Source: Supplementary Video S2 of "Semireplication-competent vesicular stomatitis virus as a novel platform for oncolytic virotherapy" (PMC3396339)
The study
The authors split the genes of vesicular stomatitis virus (VSV) between two vectors, each lacking a different viral gene, so that each can supply what the other lacks. They test such pairs in cell culture and in mice as possible tumour-killing agents.

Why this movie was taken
It is the single-vector control for a companion movie of cells given two vectors, VSV*ΔG and VSVΔL-DsRed. Here a culture of BHK-21 baby hamster kidney cells was infected with VSV*ΔG only (label in frame), at 0.05 infectious units per cell. This vector lacks the gene for the envelope protein G and carries eGFP, so green reports cells expressing the vector's genes. The DsRed (red) vector was not added. The large dark field is fluorescence; the grey inset at upper right is a transmitted-light view of the cell layer, presumably the same field (not stated). Filmed over 24 h after infection; frame interval and scale are not given.

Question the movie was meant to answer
With this vector alone, does green fluorescence appear, when and in how many cells, does its distribution change over time, and does the cell layer change in appearance?

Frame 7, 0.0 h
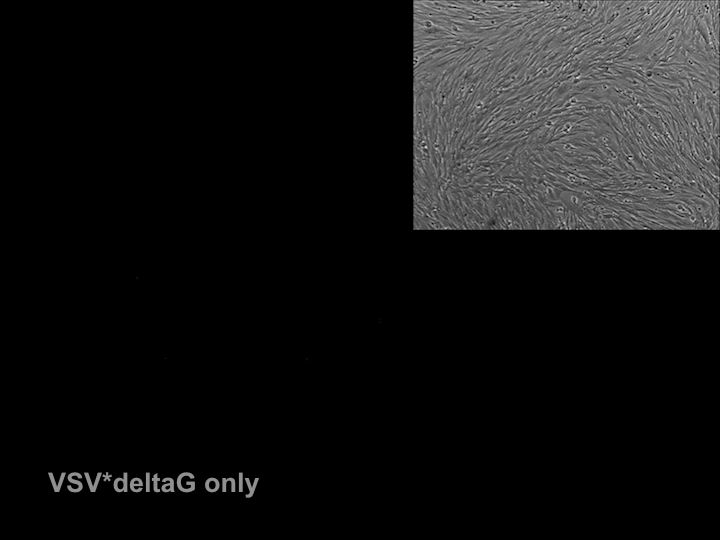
The BHK-21 fibroblasts have met the vector but are not yet making detectable eGFP. The fluorescence field is dark except for a few barely visible specks, far smaller than a cell; they are probably fixed spots of the camera, since the clearest one sits at the same image position in the companion culture. In the transmitted-light view, spindle-shaped cells lie packed side by side in sweeping, aligned streams, as healthy confluent fibroblasts do. The scattered rounded cells could be dividing or dying, and at this time need not reflect infection.

VSV is known to enter by endocytosis, and its G protein fuses the viral envelope with the acidified endosome, releasing the RNA genome, wrapped in N protein, into the cytoplasm. The polymerase carried in with it (L with P) transcribes the genes and later copies the genome, while M protein shuts down host gene expression and helps round up the cell. VSV*ΔG particles presumably carry G supplied by the producer cells, as with a closely related vector grown on G-expressing helper cells (PMC3187809), so they can enter once. Inside BHK-21 cells they can replicate and make eGFP, but not new G, so progeny should be unable to infect neighbours. At 0.05 infectious units per cell, about one cell in twenty should light up. The test is whether eGFP stays confined to those first cells and spares the surrounding layer.

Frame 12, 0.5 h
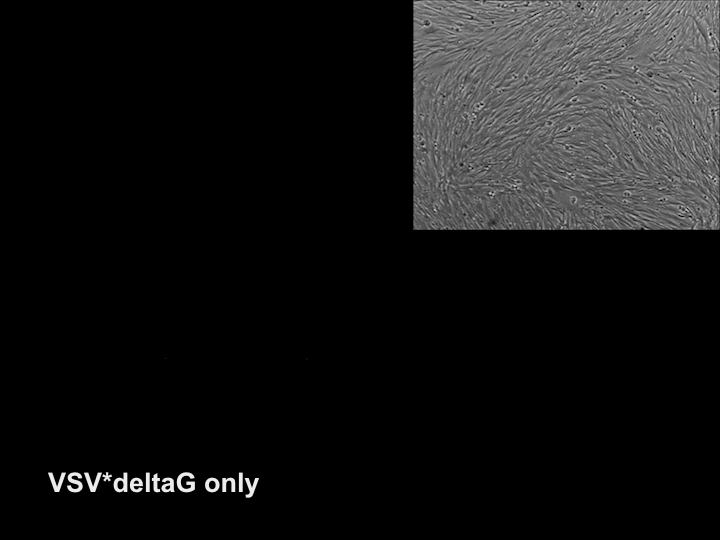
The cells remain in the silent phase before detectable eGFP, with no cell lighting up over this half hour. The faint specks stay in place without growing or brightening, and some drop below visibility, which supports the earlier reading that they are not cells beginning to express the vector. The fibroblasts keep their aligned streams. A few small groups of bright, rounded cells have become more noticeable among them, but rounding precedes any eGFP here, so mitosis or ordinary cell turnover is more likely than a viral effect.

The silence does not mean that nothing is happening inside. Incoming particles are probably being taken up and uncoated, and the first genomes may already be transcribed. A single genome yields few mRNAs, however, and eGFP must be translated, folded and oxidised to form its chromophore before it glows. In other VSV reporter infections, visible signal typically takes a few hours, once genome copying has multiplied the templates.

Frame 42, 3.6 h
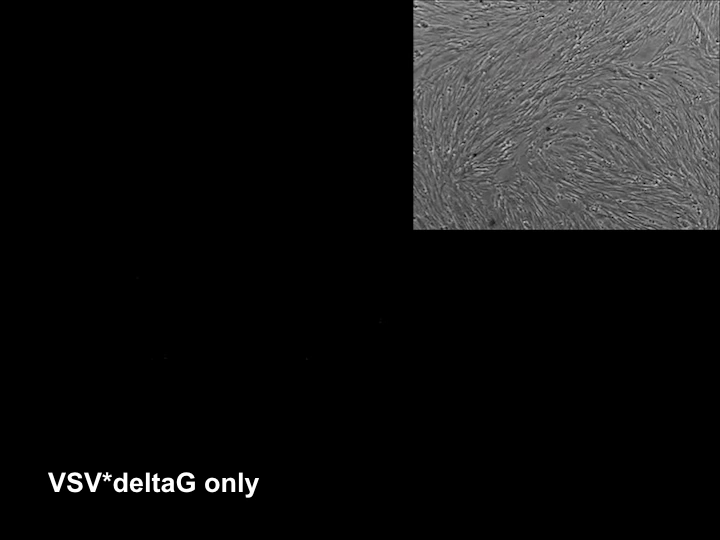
The culture is still in the silent phase: no BHK-21 cell shows recognisable eGFP by 3.6 h. Two of the specks lost earlier are visible again in their old places by 1.0 h and then stay equally faint, so they hover at the detection limit and their disappearance meant little. Infected cells would be expected to brighten steadily and fill out to a cell shape.

The fibroblasts themselves are active. They shift and realign within their streams, and smoother patches and a cluster of bright-edged, raised cells develop where streams meet. The groups of rounded cells seen at 0.5 h largely disappear, beginning in the first hour or so. Rounded cells that had divided may have flattened back into the layer, or loose dead cells may have drifted off; either fits the earlier view that this rounding was not viral. M protein has produced no visible widespread damage. In the few infected cells, transcription and genome copying are probably under way, with eGFP still below detection.

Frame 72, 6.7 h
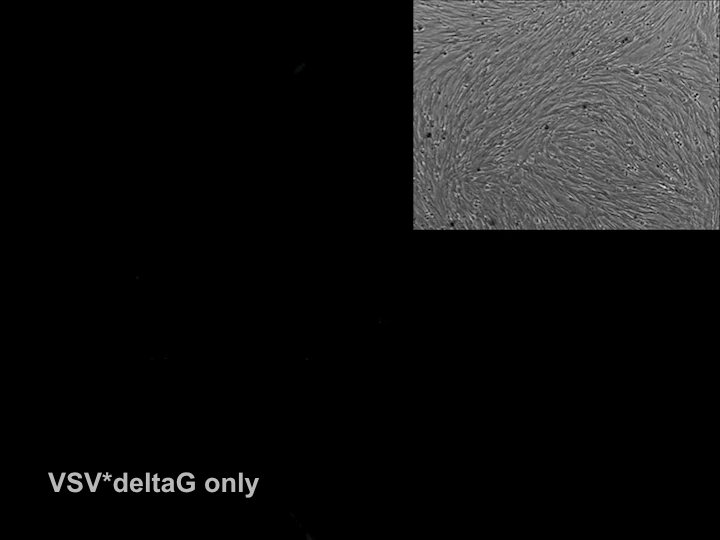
The first infected BHK-21 cells are crossing the threshold of detectable eGFP, ending the silent phase. A very faint patch first shows at about 5.7 h and strengthens through 6.2 to 6.7 h into an elongated, spindle-like form. A second faint signal emerges at the lower edge of the field at almost the same time, from about 5.9 h. Unlike the old specks, which still only flicker in place, these brighten progressively and have the size and shape of a fibroblast, so they are probably true vector expression. The spindle shape suggests that this cell has not yet rounded up.

The steady rise fits genome copying that multiplies templates for eGFP mRNA, and the timing matches a closely related G-deleted reporter vector, whose infected cells were readily detected 5 to 6 h after infection (PMC3187809). So few cells are visible, well below one in twenty, probably because most infected cells are still under the detection limit. Onset this early and separate fits the original inoculum and says nothing yet about spread. The layer remains intact and streaming; the raised cells where streams meet have largely flattened, so their brightness was not lasting damage.

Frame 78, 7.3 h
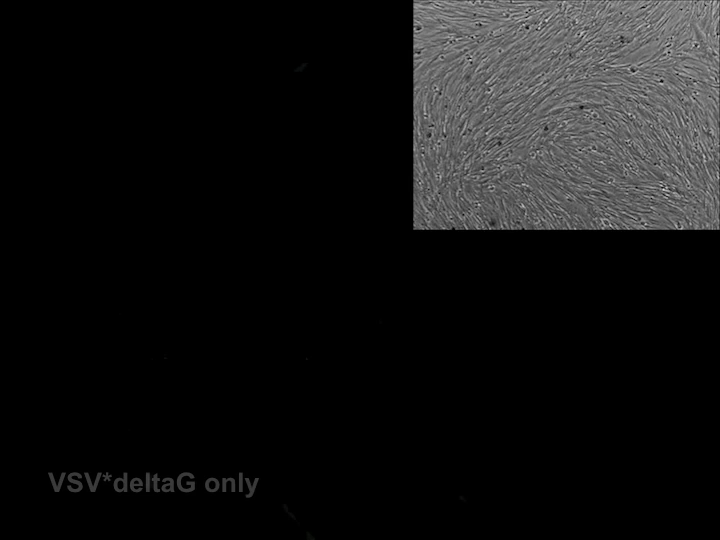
More BHK-21 cells are bringing eGFP above detection, one at a time. The spindle-like cell seen earlier keeps its place and elongated form as it slowly strengthens. At the lower edge, the faint signal resolves into two slender segments in line, either neighbouring cells in one stream or parts of one long fibroblast. A third site, well apart from both, becomes just visible at about 7.2 h; it is so faint that its identity as an infected cell still needs confirming. The old specks flicker or fade without growing.

This staggered onset probably reflects differences between cells in when the particle entered and how quickly genome copying took off. Since the signals are few and most are widely separated, they fit independent first-round infections. The paired segments could also arise from division of an infected cell, so their closeness is not evidence of spread. The fibroblast layer remains continuous and aligned, with only scattered rounded cells, and the lit cells are still elongated, so M protein has caused no obvious rounding in them yet.

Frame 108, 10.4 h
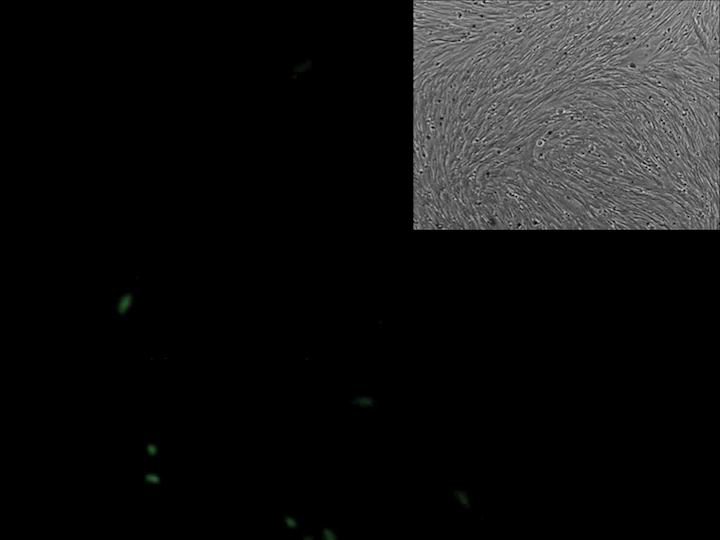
The infected BHK-21 cells are now rounding up as their vector expression climbs, the first sign of a cytopathic effect. By 7.8 h several more cells have crossed the eGFP threshold, and another follows at about 8.4 h. The third site seen earlier fills out into a cell, confirming infection. As they brighten, several cells retract: one spindle shortens into a compact oval by 10.4 h, a lower neighbour collapses within the last half hour, and the slender cells at the lower edge become short bodies. This probably reflects M protein disturbing the cytoskeleton and blocking host gene expression; M expressed alone rounds and detaches BHK cells (PMC4474437).

The pace differs between cells: the first spindle to light up stays dim and elongated, overtaken by later cells, perhaps through slower genome copying.

About eight or nine cells glow, still well below one in twenty. Two lie close together. The caption covered one of them until about 7.5 h, so its exact onset is unseen, but it was still dim then and its partner emerged at about 7.4 h; neither clearly seeded the other. The surrounding layer stays continuous and curls into a tighter swirl, so its cells remain motile.

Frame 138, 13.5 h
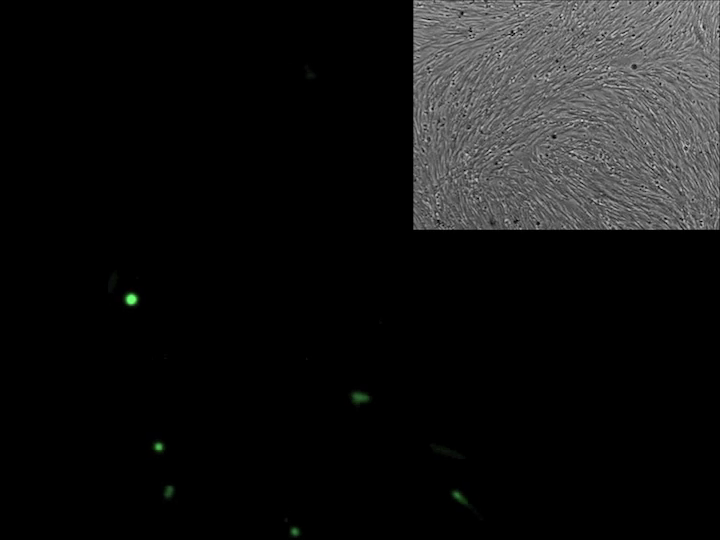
The infected BHK-21 cells are deepening their own infections, while the count of lit cells barely changes. The brightest cell shrinks from an oval to a compact sphere by about 11.9 h, then keeps brightening to 13.5 h. Rounding concentrates eGFP in a thicker body, but the later rise without further shrinkage suggests continued synthesis, with viral mRNAs still translated. One of the close pair and a cell at the lower edge also round up. Others lag: one brightens while trailing a thin process, probably a retraction fibre. The isolated dim cell, the first to light up, takes another course: it collapses abruptly at about 12.1 to 12.5 h, loses about half its signal and by 12.9 h has a small separate piece beside it. Cell death is a likely reason, since a cell that merely rounded would keep its eGFP.

Two faint, elongated cells appear, one at about 11.2 h and one beside the brightest cell at about 12 h. They could be late first-round infections; limited transfer cannot be excluded, but no expanding cluster follows. Another lit cell drops out of view at the lower edge. The surrounding layer remains continuous and aligned, so the damage stays confined to single cells.

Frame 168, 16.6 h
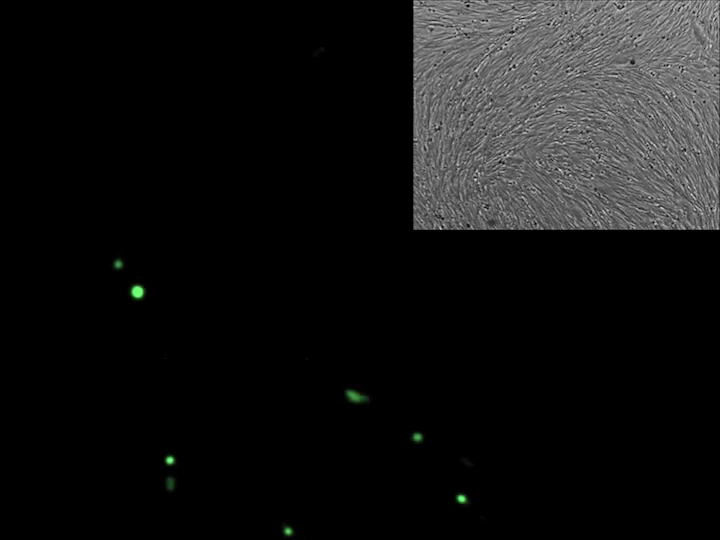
The two BHK-21 cells that lit up late are now following the same course as the first ones, confirming productive but delayed vector expression. The spindle beside the brightest cell brightens, shortens by about 15.0 h and is a small sphere by 16.0 h; the other contracts more gradually and is compact by about 16.3 h. Rounding about 3 to 5 h after eGFP becomes detectable suggests that M protein and eGFP accumulate together, and that late cells differ mainly in when replication took off.

The cell with the thin process has pulled it in and become compact and brighter. A faint speck stays where the tip of the process had been, and a similar smudge appears from about 14.5 h where the second late cell has just withdrawn its tail. Both are probably bits of cell left stuck to the dish during retraction, so they should not be counted as new infections.

The central cell strengthens but stays elongated, so the cytopathic effect remains uneven. The dimmer member of the close pair holds a steady, low signal, as if synthesis has stalled. The first cell to light up has dwindled to a faint streak. No ring of new infections surrounds even the brightest cell. The layer stays continuous and aligned, though more small rounded bodies dot it than at 10 h, as would follow from crowding and ordinary turnover.

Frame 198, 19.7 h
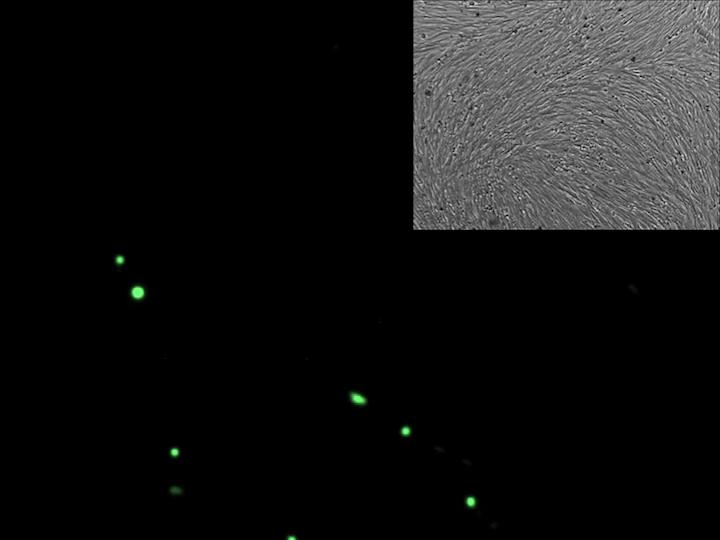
The first BHK-21 cell to light up now breaks apart: by 17.0 h its faint streak has become two specks that separate and sink to the detection limit, with only a trace left by 19.7 h. This fits death and fragmentation of a cell that never expressed much eGFP, although division of a weakly expressing cell cannot be excluded.

The central cell, the most persistent laggard, contracts only partly. From about 18.7 h it shortens by roughly an eighth and brightens, but it remains a thick oval, hours after its neighbours rounded. Both late cells also brighten after becoming compact, so viral mRNAs are probably still being translated after the cytoskeleton collapses.

The close pair draws nearly together at about 18.1 to 18.6 h, then separates again. Rounded cells are weakly anchored and are probably carried by the moving fibroblasts beneath. The dimmer partner stays weak.

The faint smudge behind the second late cell separates into two parts from about 17.5 h. Neither grows or brightens, which favours a fragmenting retraction remnant over a dividing infected cell. Another very faint signal appears from about 19 h, far from any bright cell; it could be a very late first-round infection, while local spread would favour neighbours. The surrounding layer remains continuous and aligned.

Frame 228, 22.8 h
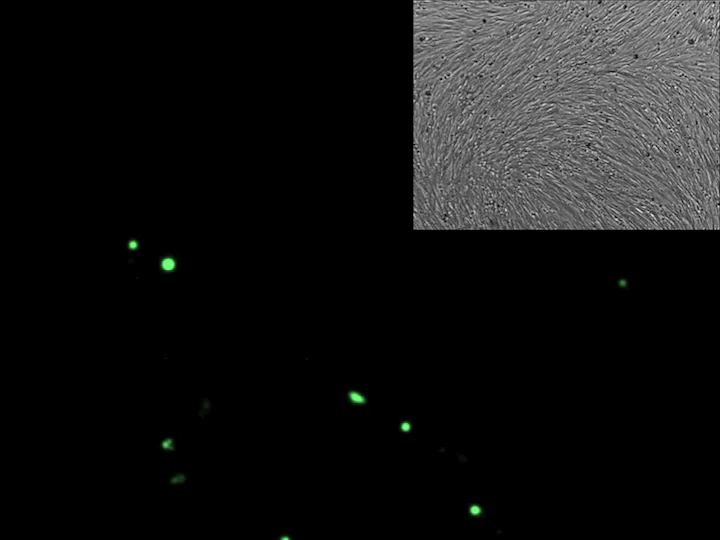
One of the brightly expressing BHK-21 cells now goes beyond rounding and appears to be dying: the brighter member of the close pair, a compact sphere since rounding, stretches at about 21.5 to 21.7 h and by 22.2 to 22.8 h is a cluster of lobes. Its peak brightness drops, but its total eGFP falls only by about a tenth between 22.1 and 22.8 h, so the signal is mostly being shared out among lobes and little leaks away. This probably reflects apoptotic blebbing and fragmentation with membranes still largely sealed, as VSV M protein is known to trigger apoptosis; division is unlikely in a cell that collapsed hours earlier.

The isolated faint signal seen from about 19 h proves to be an infected cell, brightening and condensing into a small sphere by about 22.4 h. Another very faint, elongated cell emerges from about 20.2 h near the close pair. It appears before the partner breaks up, so fragments from that death cannot explain it; late first-round expression is likelier, although limited transfer remains possible.

The central cell still resists full rounding. The brightest cell, its small companion and the other compact cells persist, with no ring of infection, and the surrounding layer stays continuous and aligned.

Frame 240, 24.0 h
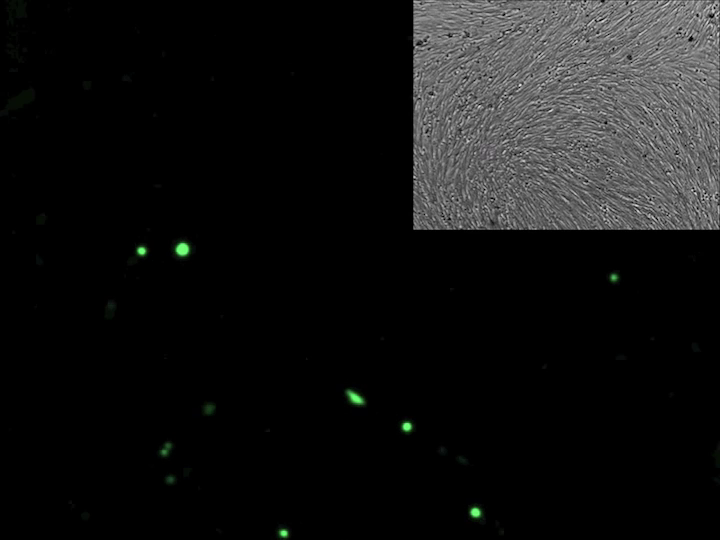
Cell death now reaches both members of the close pair. The brighter one's lobes separate by 23.0 to 23.2 h, and its dimmer partner also splits in two. The brighter cell's pieces together still hold about 85 per cent of its 22.1 h eGFP at 23.6 h, so they are probably sealed apoptotic bodies. One compact piece then disappears within about 0.1 h, at 23.9 h, without dimming first, more like a detached body floating away than a leaking one. In other cells, VSV-induced apoptosis can end either in such small bodies or in swelling and lysis (PMC5216131).

The faint cell that emerged near the pair at 20.2 h brightens and shortens into a compact body, repeating the delay of about 4 h from expression to rounding. A new weak signal appears from about 23.5 h, some distance below the brightest cell's small companion; late first-round expression is likelier than spread, but one cell cannot decide it. Many dim patches appear together at 24.0 h, too abruptly for eGFP synthesis, so the last frame probably just displays weaker signals.

The central cell stretches again from a thick oval into a spindle, lengthening by about a fifth since 22.8 h, so it is still attached and motile. The layer remains continuous and aligned with no expanding focus, as expected without new G. It looks finer-grained and more crowded with small bodies than in the early hours, so uninfected cells have probably kept dividing.

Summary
VSV*ΔG, presumably carrying G from its producer cells, can enter a BHK-21 cell once, copy its genome and make eGFP, but cannot make new G. Cells stay silent until about 5.7 h, when the first faint eGFP appears, probably after genome copying has multiplied the templates. By 10.4 h about eight or nine scattered cells glow. They shorten and round up, probably through M protein's effects on the cytoskeleton and host gene expression. Most then persist as compact, bright cells, so synthesis probably continues after rounding. A few cells light up late, from about 11.2, 12, 19, 20.2 and 23.5 h, and the four early enough to follow round within about 3 to 5 h. Three cells probably die. The first and dimmest collapses at about 12.5 h and breaks into fading specks by 17.0 h. The brighter member of the close pair breaks into lobes from about 21.5 h, its partner follows by 23.2 h, and the brighter cell's pieces keep most of its eGFP, as sealed apoptotic bodies would. The uninfected fibroblasts keep shifting and swirling as a continuous layer that grows more crowded, and no focus expands around any infected cell.

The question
Yes, eGFP appears with this vector alone: from about 5.7 h, in eight or nine cells by 10.4 h and about a dozen clear signals, some of them fragments, by 24.0 h. The cells remain scattered. Their positions change through drift and a few late onsets, without expanding foci (10.4, 19.7, 24.0 h). The layer realigns and becomes finer-grained but stays intact. Rounded lit cells line up with features in the transmitted-light inset, so the inset does show the same field. In the two-vector companion movie, eGFP instead reaches cells throughout the field and the layer ends as rounded clumps with gaps, so this quiet layer is not what the method shows when infection spreads. The movie answers timing and distribution clearly, and absence of spread only partly: late cells could be delayed first infections or rare transfer, the inset and, until about 7.5 h, the caption hide part of the fluorescence field, and many dim patches appear abruptly in the last frame. Nor does the contrast alone prove that lack of G is the cause: display and number of early lit cells also differ between the two movies. With a closely related G-deleted vector, ordinary cells released no infectious progeny (PMC3187809).

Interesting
First, rounding, brightness and death are separable. The brightest cell stays a sphere for about 12 h, the close pair fragments, and the dimmest cell breaks up first. M protein might collapse the cytoskeleton well before apoptosis commits, and a cell that dies early might simply have no time to brighten. The observation is fairly sure, the mechanism a guess; image a caspase reporter and membrane-permeability dye, with and without caspase inhibitor.

Second, the central cell becomes bright yet only shortens to a thick oval at about 20 to 23 h and is a spindle again at 24.0 h, so eGFP level alone does not predict rounding. M may be low or mutated there, or adhesion stronger. This is one cell, so confidence is low; stain M and actin in many cells, and sequence virus from outliers.

Third, onset differs by more than 12 h between cells, and some stay dim. Slow uncoating, defective genomes or rare transfer could explain this; in BHK-21 cells, defective interfering particles delay VSV reporter expression from 6 h to as late as 35 h (PMC4984635). The spread is clear, its cause unknown; add neutralising anti-G antibody after entry, and track genome copies in single cells.

